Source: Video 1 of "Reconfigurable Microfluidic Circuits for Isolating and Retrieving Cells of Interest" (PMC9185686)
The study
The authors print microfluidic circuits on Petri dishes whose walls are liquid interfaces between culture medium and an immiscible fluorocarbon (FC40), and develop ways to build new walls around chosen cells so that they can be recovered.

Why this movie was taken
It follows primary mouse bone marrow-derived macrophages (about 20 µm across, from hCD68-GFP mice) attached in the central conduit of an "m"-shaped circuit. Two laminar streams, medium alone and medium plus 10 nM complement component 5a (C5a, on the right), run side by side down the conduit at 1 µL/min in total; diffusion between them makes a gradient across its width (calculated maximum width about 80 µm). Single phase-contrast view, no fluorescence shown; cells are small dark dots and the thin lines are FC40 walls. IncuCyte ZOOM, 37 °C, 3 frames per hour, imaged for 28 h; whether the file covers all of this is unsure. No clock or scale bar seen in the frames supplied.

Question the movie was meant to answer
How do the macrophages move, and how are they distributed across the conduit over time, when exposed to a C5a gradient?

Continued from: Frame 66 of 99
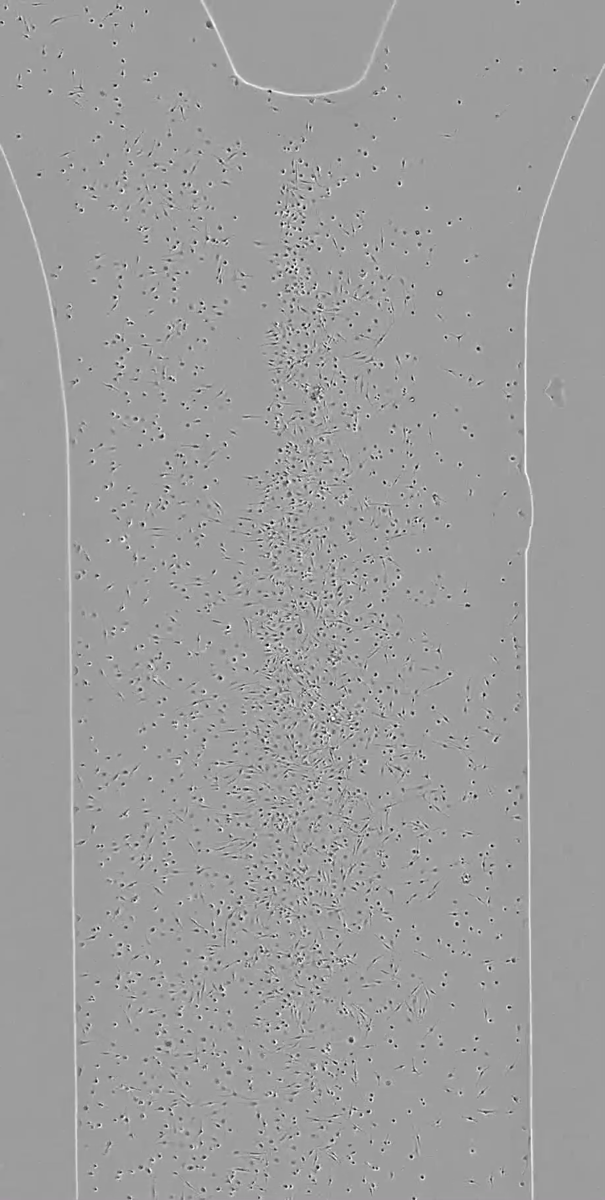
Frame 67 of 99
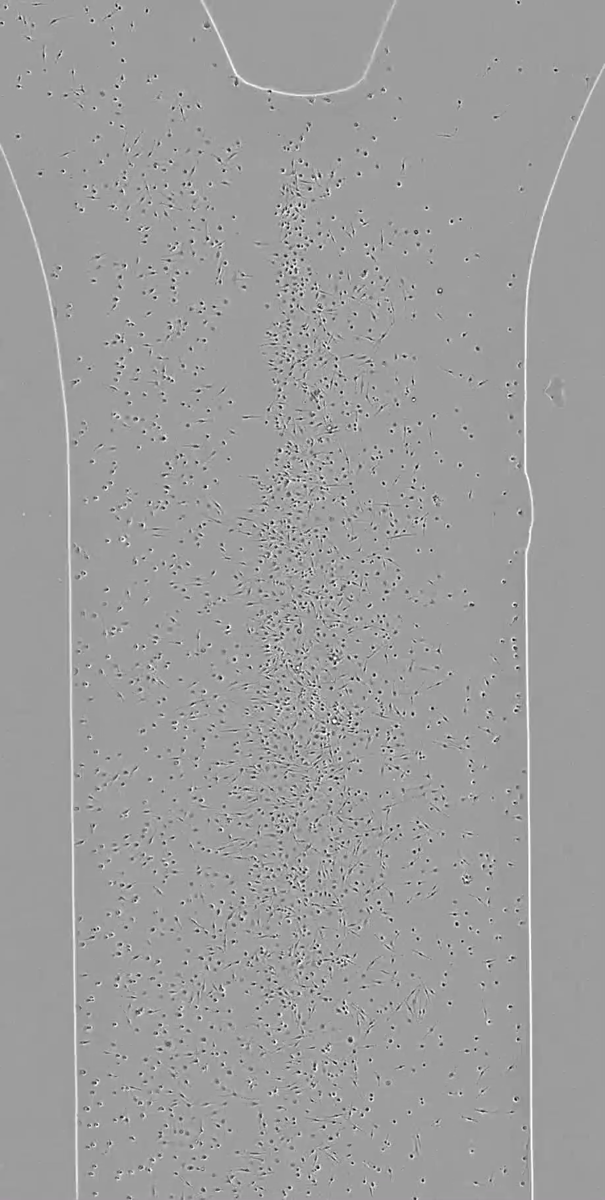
The macrophages hold their distribution over this single interval, about 20 minutes at the stated frame rate, while individual cells keep remodelling. On the C5a side of the lower band, a loose arc of cells loses its outline as its members shift and change shape. Farther out, a stretched cell next to a long parallel pair appears to shorten, while the pair itself, the fan downstream and the old clump stay in place. Retraction therefore seems to continue cell by cell, not as a coordinated response of the whole C5a side, which would fit cells in nearly uniform C5a acting independently or responding to their neighbours.

On the medium side, crosswise spindles still border the cleared strip without a measurable advance. That fits the slow pace of the earlier inward shift, which took over an hour to show, so this pause cannot tell whether C5a guidance has stopped.

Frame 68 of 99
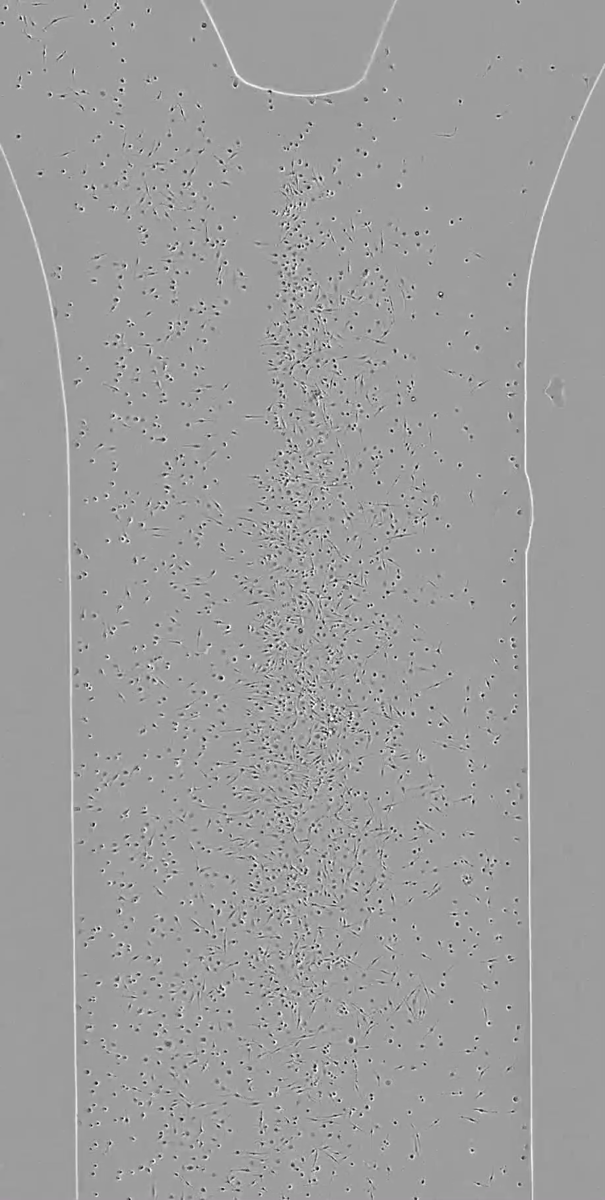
The macrophages keep their overall distribution over this single interval, about 20 minutes at the stated frame rate, but some now extend again where others had been pulling in. On the C5a side of the lower band, long, thin, curved cell profiles appear among shorter neighbours, and farther out a cell near the wall seems to stretch crosswise. Meanwhile a tight trio rearranges, and the stretched cell, the parallel pair and the old clump stay put. The retraction I described at frames 66 and 67 therefore looks less like a lasting trend than one half of an extend-and-retract cycle that cells run out of step. Bent profiles suggest cells steering around neighbours, though two cells touching end to end would look similar.

On the medium side of the lower band, crosswise spindles persist, some now forming a nearly continuous line toward the crowd, consistent with continued protrusion along the C5a axis. The cleared strip neither widens nor refills measurably, so net migration remains unresolved over so short a step.

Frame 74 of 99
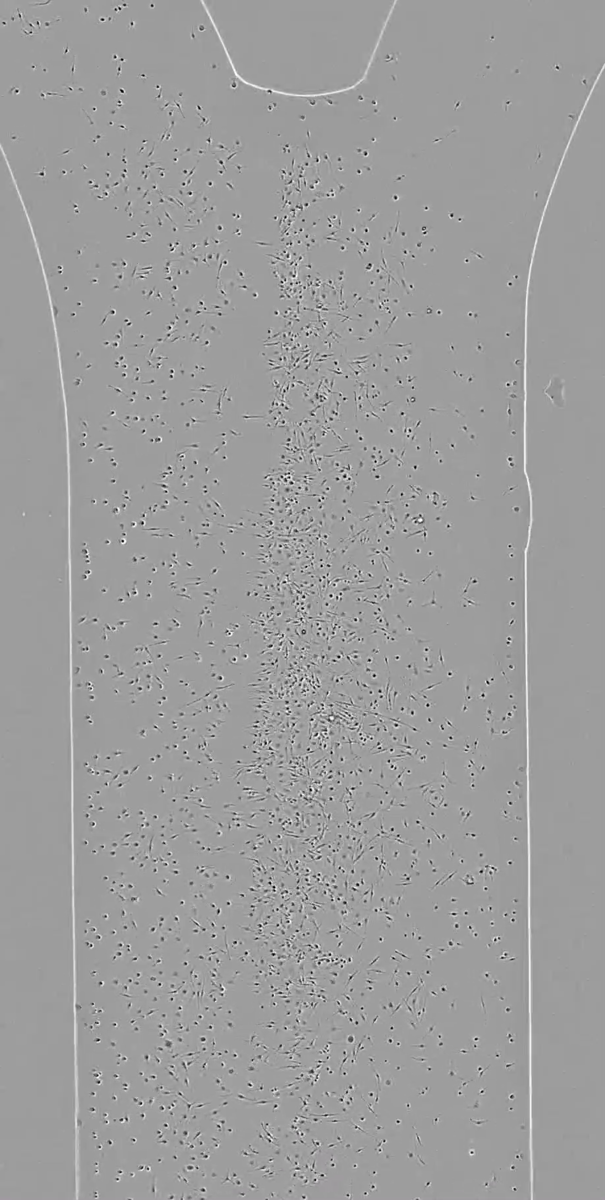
The macrophages at the rear of the lower band keep moving toward C5a, and over about two hours the shift becomes visible. Cells on its medium side, still loosely scattered at the start, thin out gradually, leaving a row of crosswise spindles beside a strip with few cells, and the band's edge advances by about a cell diameter. The cleared zone now runs farther down the conduit. Just outside the band more than nine in ten of the larger moves point toward C5a, so the pause at frames 64 to 68 reflected slow crawling, not lost guidance. C5aR1-biased protrusion best explains it, because cells behind the edge stay crowded and those nearer the medium-side wall move without a shared direction.

On the C5a side, cells near a dense cluster stretch into long, oblique spindles that lengthen over the last few frames, while small clumps regroup locally. This could be contact guidance, or exploration without a slope to follow. The far C5a stream stays sparse, although a row of compact cells is growing along its wall; a similar row along the medium-side wall suggests that wanderers stop at the FC40, not that C5a draws them there.

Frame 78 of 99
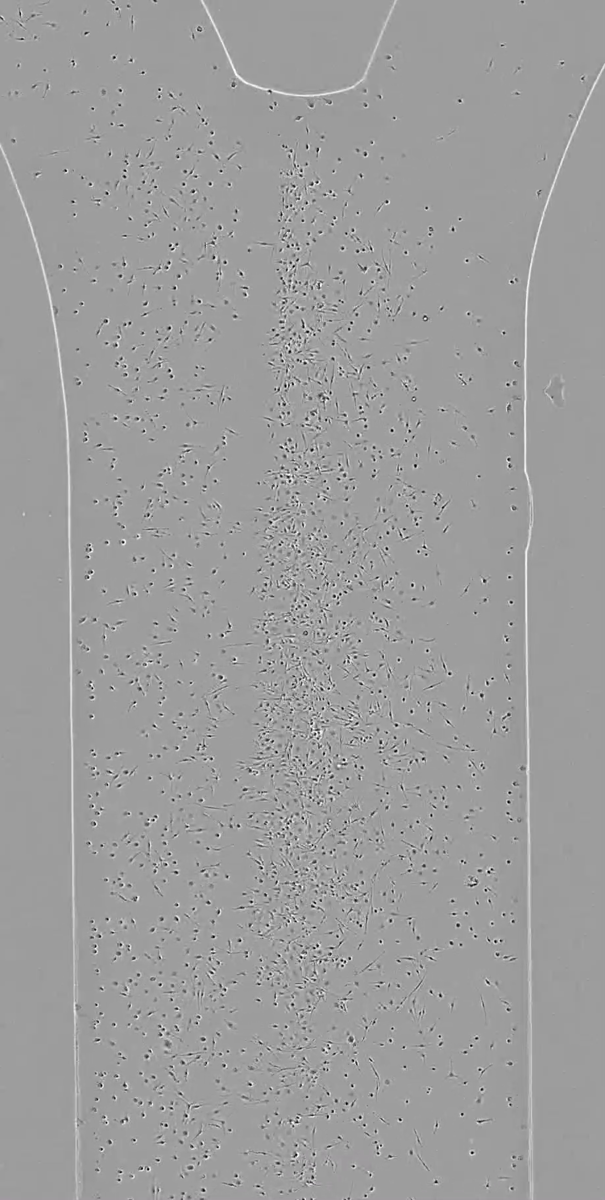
The macrophages at the rear of the band creep on toward C5a over about 80 minutes, by about a cell diameter at most, and the strip beside them goes on emptying in the mid and lower conduit. Crosswise spindles still fringe the edge, and those just outside it drift inward, so C5a guidance continues and keeps cells from wandering back. Upstream, where the strip is already clean, the edge holds. Near the bottom of the view the band fills a little, but the strip there has not clearly cleared.

On the C5a side, the long oblique spindles I described at frame 74 shorten or separate, and a stretched cell beside the old clump lengthens briefly before drawing in. A loose ring of cells nearby disperses, while other cells form a long, thin line roughly along the conduit. This turnover favours exploration without a lasting slope over stable contact guidance, although the new line could be several cells touching end to end. The far C5a side stays sparse.

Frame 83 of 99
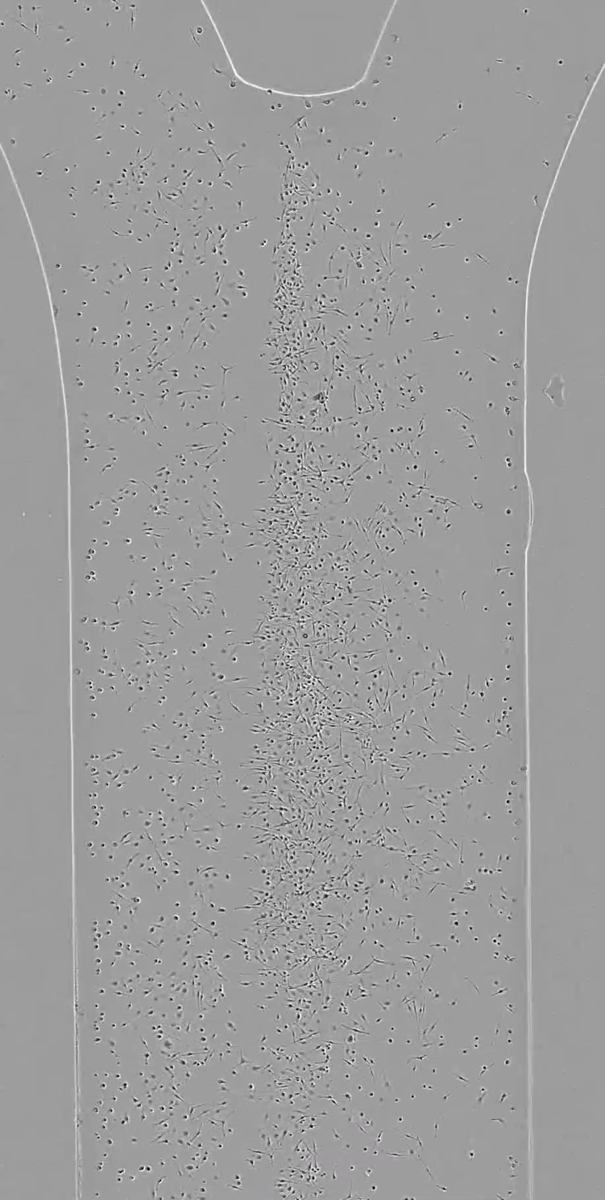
The macrophages keep concentrating along the midline, and over about 100 minutes the band becomes narrower in the upper conduit and better defined at both ends. Just below the central wall, where the streams have only just met and the C5a slope should be steepest, cells form a slim column beside a clean strip on the medium side. Near the bottom of the view the strip now thins and the band beside it fills. C5aR1-guided crawling probably now organises cells along most of the visible conduit, acting later or more weakly downstream.

In the lower conduit, crosswise spindles still fringe the band without a clear further advance. On the C5a side, long oblique cells have drawn in and an open patch persists as neighbours shuffle. The old clump stays compact, and so does a dark aggregate in the upper band that has been there since early on, so a few cells remain held together, or around debris, while the rest turn over. There is still no mass crossing.

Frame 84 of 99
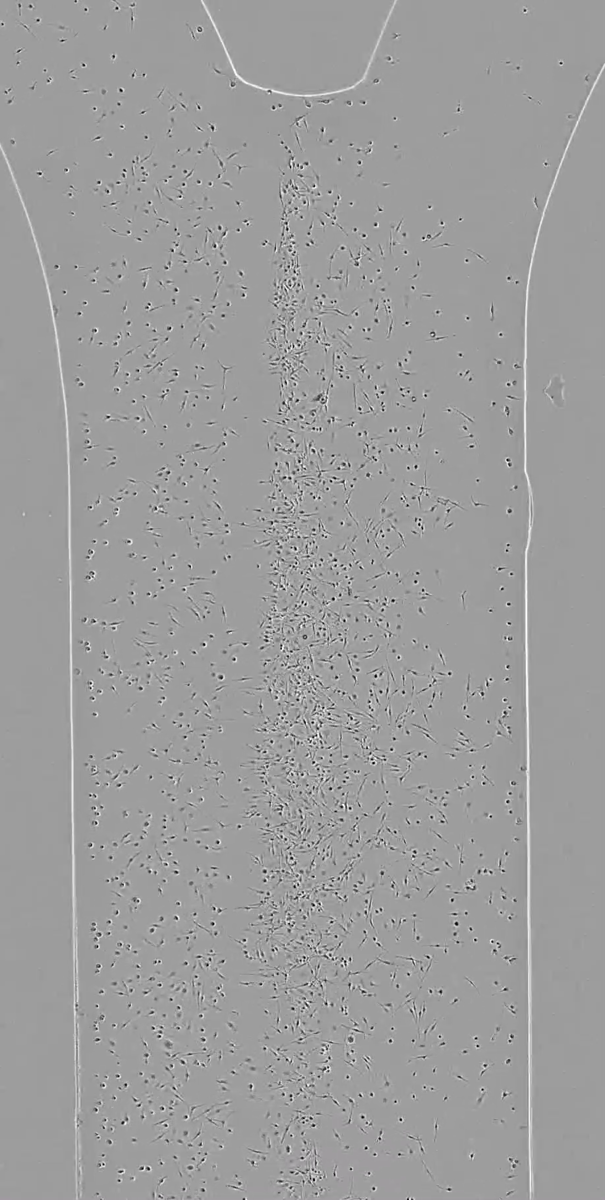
The macrophages hold their overall distribution over this single interval, about 20 minutes at the stated frame rate, while individual cells keep cycling between extension and retraction. On the medium side, crosswise spindles fringe the lower band in nearly the same place and the cleared strip does not refill. This fits continued C5a guidance, although the step is too short to show net migration.

On the C5a side of the lower band, a line of cells reaching toward the wall breaks up: its inner members shift or shorten, while the outermost few stay nearly in place. Nearer the band, elongated cells come into a clearer oblique arc beside the open patch, probably through contact with one another, since C5a there should be nearly uniform. A parallel group of spindles near the wall and the old clump barely change.

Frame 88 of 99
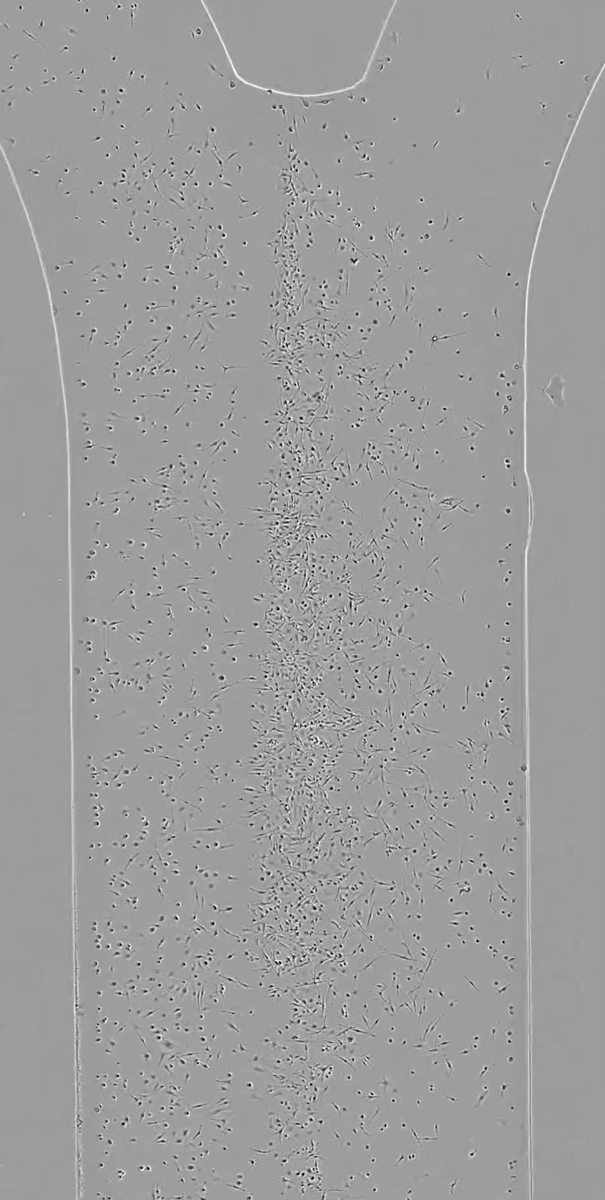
The macrophages at the rear of the band hold the ground they have gained: over about 80 minutes the medium-side edge moves little, and crosswise spindles still fringe it in the lower conduit. The cleared strip is not refilled, as expected if C5aR1 signalling still biases protrusion up the slope and few cells remain within its reach to be recruited.

Inside the band, cells become more unevenly packed. Near its lower end they gather into a denser patch with a rounded downstream border, clearer from the middle of the interval onward, above a looser stretch. C5a should change little over so short a distance along the flow, so neighbour contact or cell-derived signals are likelier causes, though a small local bend in the interface could contribute.

On the C5a side, the oblique arc I described at frame 84 is lost by the next frame, so it was transient. The compact clump and parallel spindles near the wall persist, and there is no mass crossing.

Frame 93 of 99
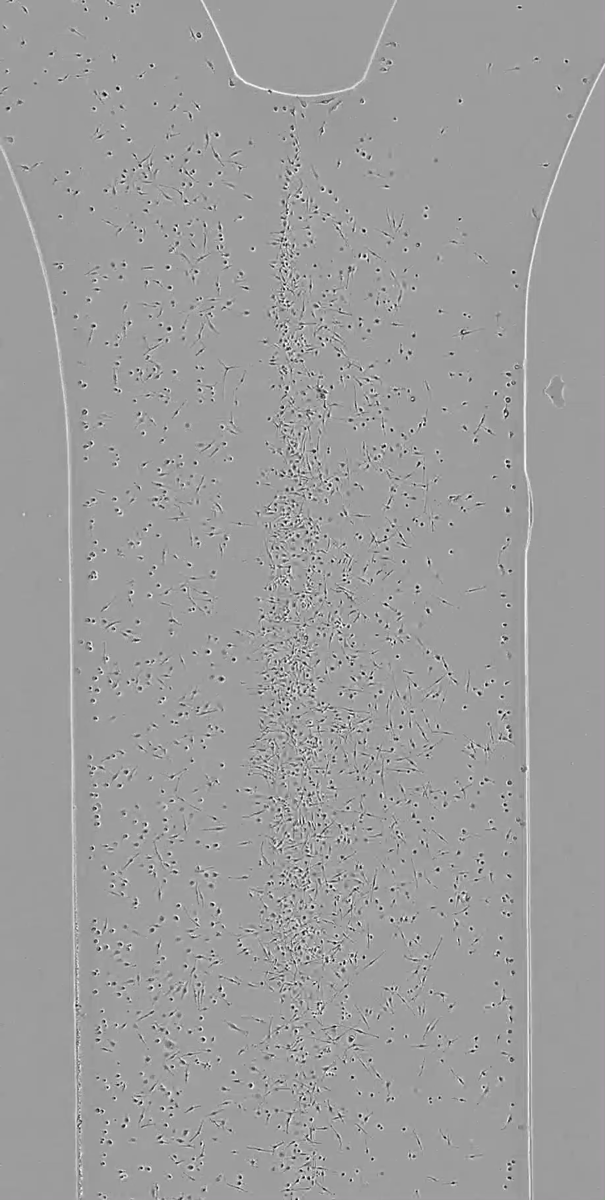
The macrophages at the rear of the lower band appear to edge toward C5a again over about 100 minutes. The medium-side edge there draws in slightly, by about a cell diameter, and spindles still lying across the stream fringe it. Elsewhere the edge holds and the cleared strip does not refill, so C5aR1-biased protrusion probably now mostly maintains the band, with few cells left within reach to recruit.

The dense patch I described at frame 88 loses its rounded downstream border as its cells spread and stretch, joining the looser stretch below. That shape was therefore transient, which favours changing contacts between neighbours over a fixed bend in the interface.

On the C5a side, some cells extend long, straight processes at differing angles, consistent with motile cells lacking a shared direction. The group of spindles near the wall stretches and rearranges but has not yet dispersed, and the clump farther downstream persists. There is still no mass crossing.

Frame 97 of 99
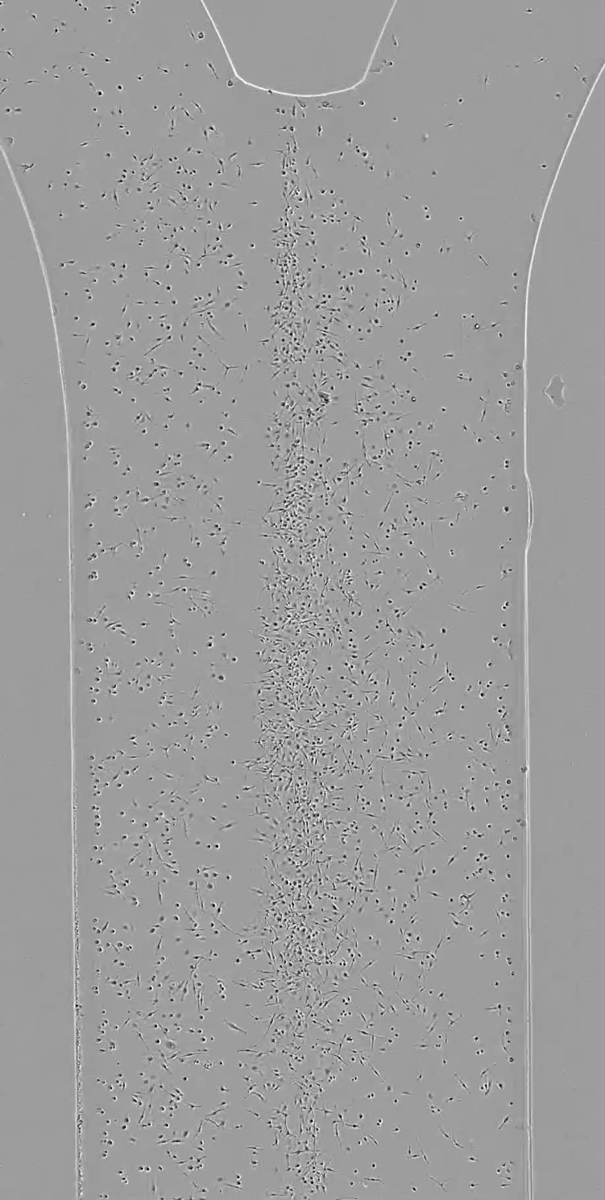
The macrophages now mostly maintain the band: over about 80 minutes its medium-side edge hardly moves in the lower conduit, crosswise spindles still fringe it, and the cleared strip does not refill. The further inward edging I reported at frame 93 therefore does not clearly continue. Since fringe cells keep changing shape and place, the edge is probably held by C5aR1-biased protrusion that turns strays back, with few cells left in reach to recruit, and not by cells that have stopped. Below the central wall the column looks slightly fuller, but too little to call new inflow.

On the C5a side of the band, several spindles converge into a star-shaped group that is clearest two frames before the end, then separates. A loose cluster near the wall also disperses, while a tight one farther downstream begins to loosen. These brief contacts fit exploring cells meeting in nearly uniform C5a, though a local signal between neighbours is possible. There is still no mass crossing.

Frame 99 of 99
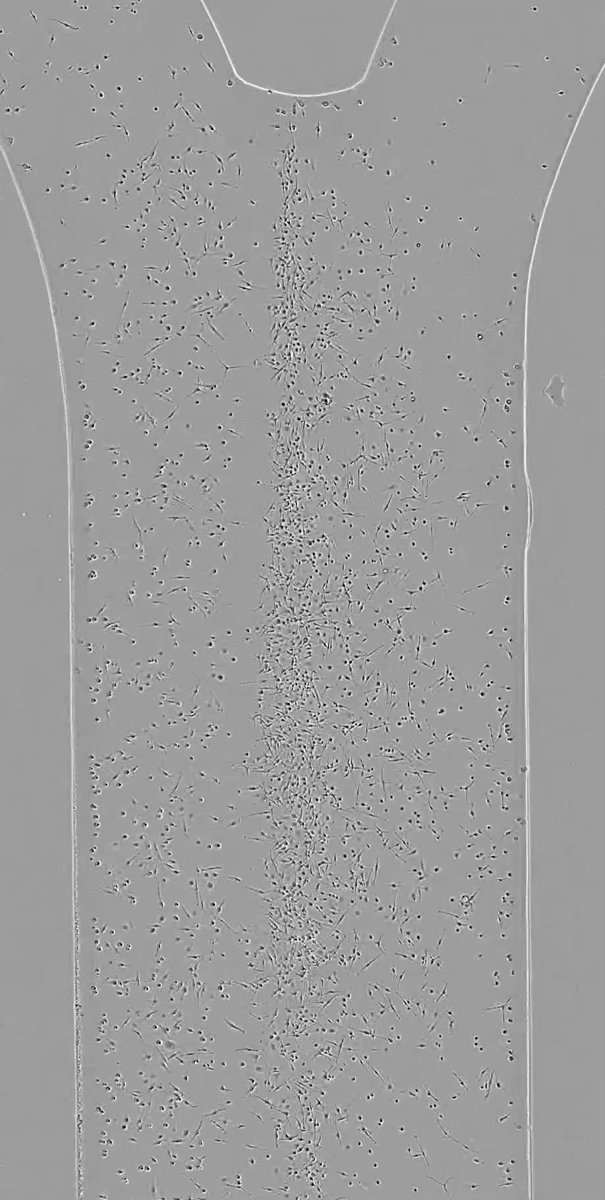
The macrophages finish with the band maintained and not advancing. Over these last two intervals (about 40 minutes at the stated rate), crosswise spindles still fringe its medium-side edge in the lower conduit and the cleared strip stays open. On the C5a side, a row of crosswise cells and a long cell lying along the flow barely move, while neighbours stretch or separate. The tight cluster near the wall also persists, so the loosening I noted at frame 97 went no further.

Downstream the band ends lopsided, sharp toward medium and fading gradually into the C5a stream; near the central wall it is a slim column, fairly sharp on both sides. The lopsided form is expected if C5aR1-biased protrusion collects cells within reach of the slope, and cells beyond it then spread without direction. Mass crossing never occurs, although compact cells now line both FC40 walls. Cells far out on the medium side remain. Cell movements show that the drift toward C5a is real and local to the band's medium side, but without a tracer or a C5a-free control neither the interface's path nor the need for C5a is shown.

Ninety-nine frames at three per hour would exceed the stated 28 h, so my durations are approximate.

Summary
Macrophages crawl on the dish between fluid FC40 walls while medium and C5a streams flow side by side. From other work, C5aR1 mediates their directed crawling toward C5a (PMC13061319). They start crowded over the medium side and centre, and sparse in the C5a stream. By frame 26 (about 9 h at the stated rate) cells near the interface have moved toward C5a, leaving a thin strip beside a midline band. Between frames 26 and 54 (to 18 h) a second, wider movement follows: cells from far into the medium stream crawl toward C5a, fill the strip and broaden the band. Around frames 54–63 (18–21 h) this responsive zone draws back to the band's edge; the strip reopens, first upstream, then downstream by frame 74 (25 h). By frame 83 (28 h) a slim upstream column borders a clean strip, which remains at frame 99 (nominally 33 h, beyond the stated 28 h, so times are approximate). The C5a side shows local regrouping and no mass crossing, though compact cells come to line both walls.

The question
The movie answers this largely. Macrophages end crowded along the midline, bordered by a cleared strip toward medium and, downstream, fading gradually into the C5a stream, while many remain far out on the medium side (compare frames 26, 50, 66, 83 and 99). Short stretches of movement show how: just on the band's medium side about 80–90% of larger moves point toward C5a, while within the C5a stream they point either way. Between frames 26 and 54 the counted total stays nearly constant as the medium side loses about 170 cells and the band gains about 120, so crawling explains most of the change. Without a C5a-free control, chemotaxis is the best explanation but not proven.

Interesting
First, the zone of directed movement widens toward medium (frames 26–54), more downstream than upstream, then narrows by frame 63, as the walls' contrast changes. The interface may have drifted toward medium and returned after a change in flow. C5a uptake by the cells, which sharpens imposed gradients in other work (PMC13061319), could also reshape the slope, though depletion alone would not obviously carry it toward medium. I am confident of the change, not its cause. Co-flowing a fluorescent tracer or labelled C5a while tracking cells would separate these.

Second, crosswise alignment is strongest where movement is directed: it spreads across the medium side at frame 50 and shrinks to the band's fringe by frame 63, while C5a-side cells stay mixed. The slope probably sets both body axis and direction. I am fairly sure of the link. Uniform-C5a and C5aR1-antagonist controls would test it.

Third, C5a-side cells form arcs, clusters and a star-shaped group (just before frame 97) that soon separate, although some clumps last. Contact or locally secreted chemokines could draw them together; chance meetings are equally plausible, so confidence is low. Comparing encounters with simulated random walks, and blocking candidate chemokine receptors, would test this.

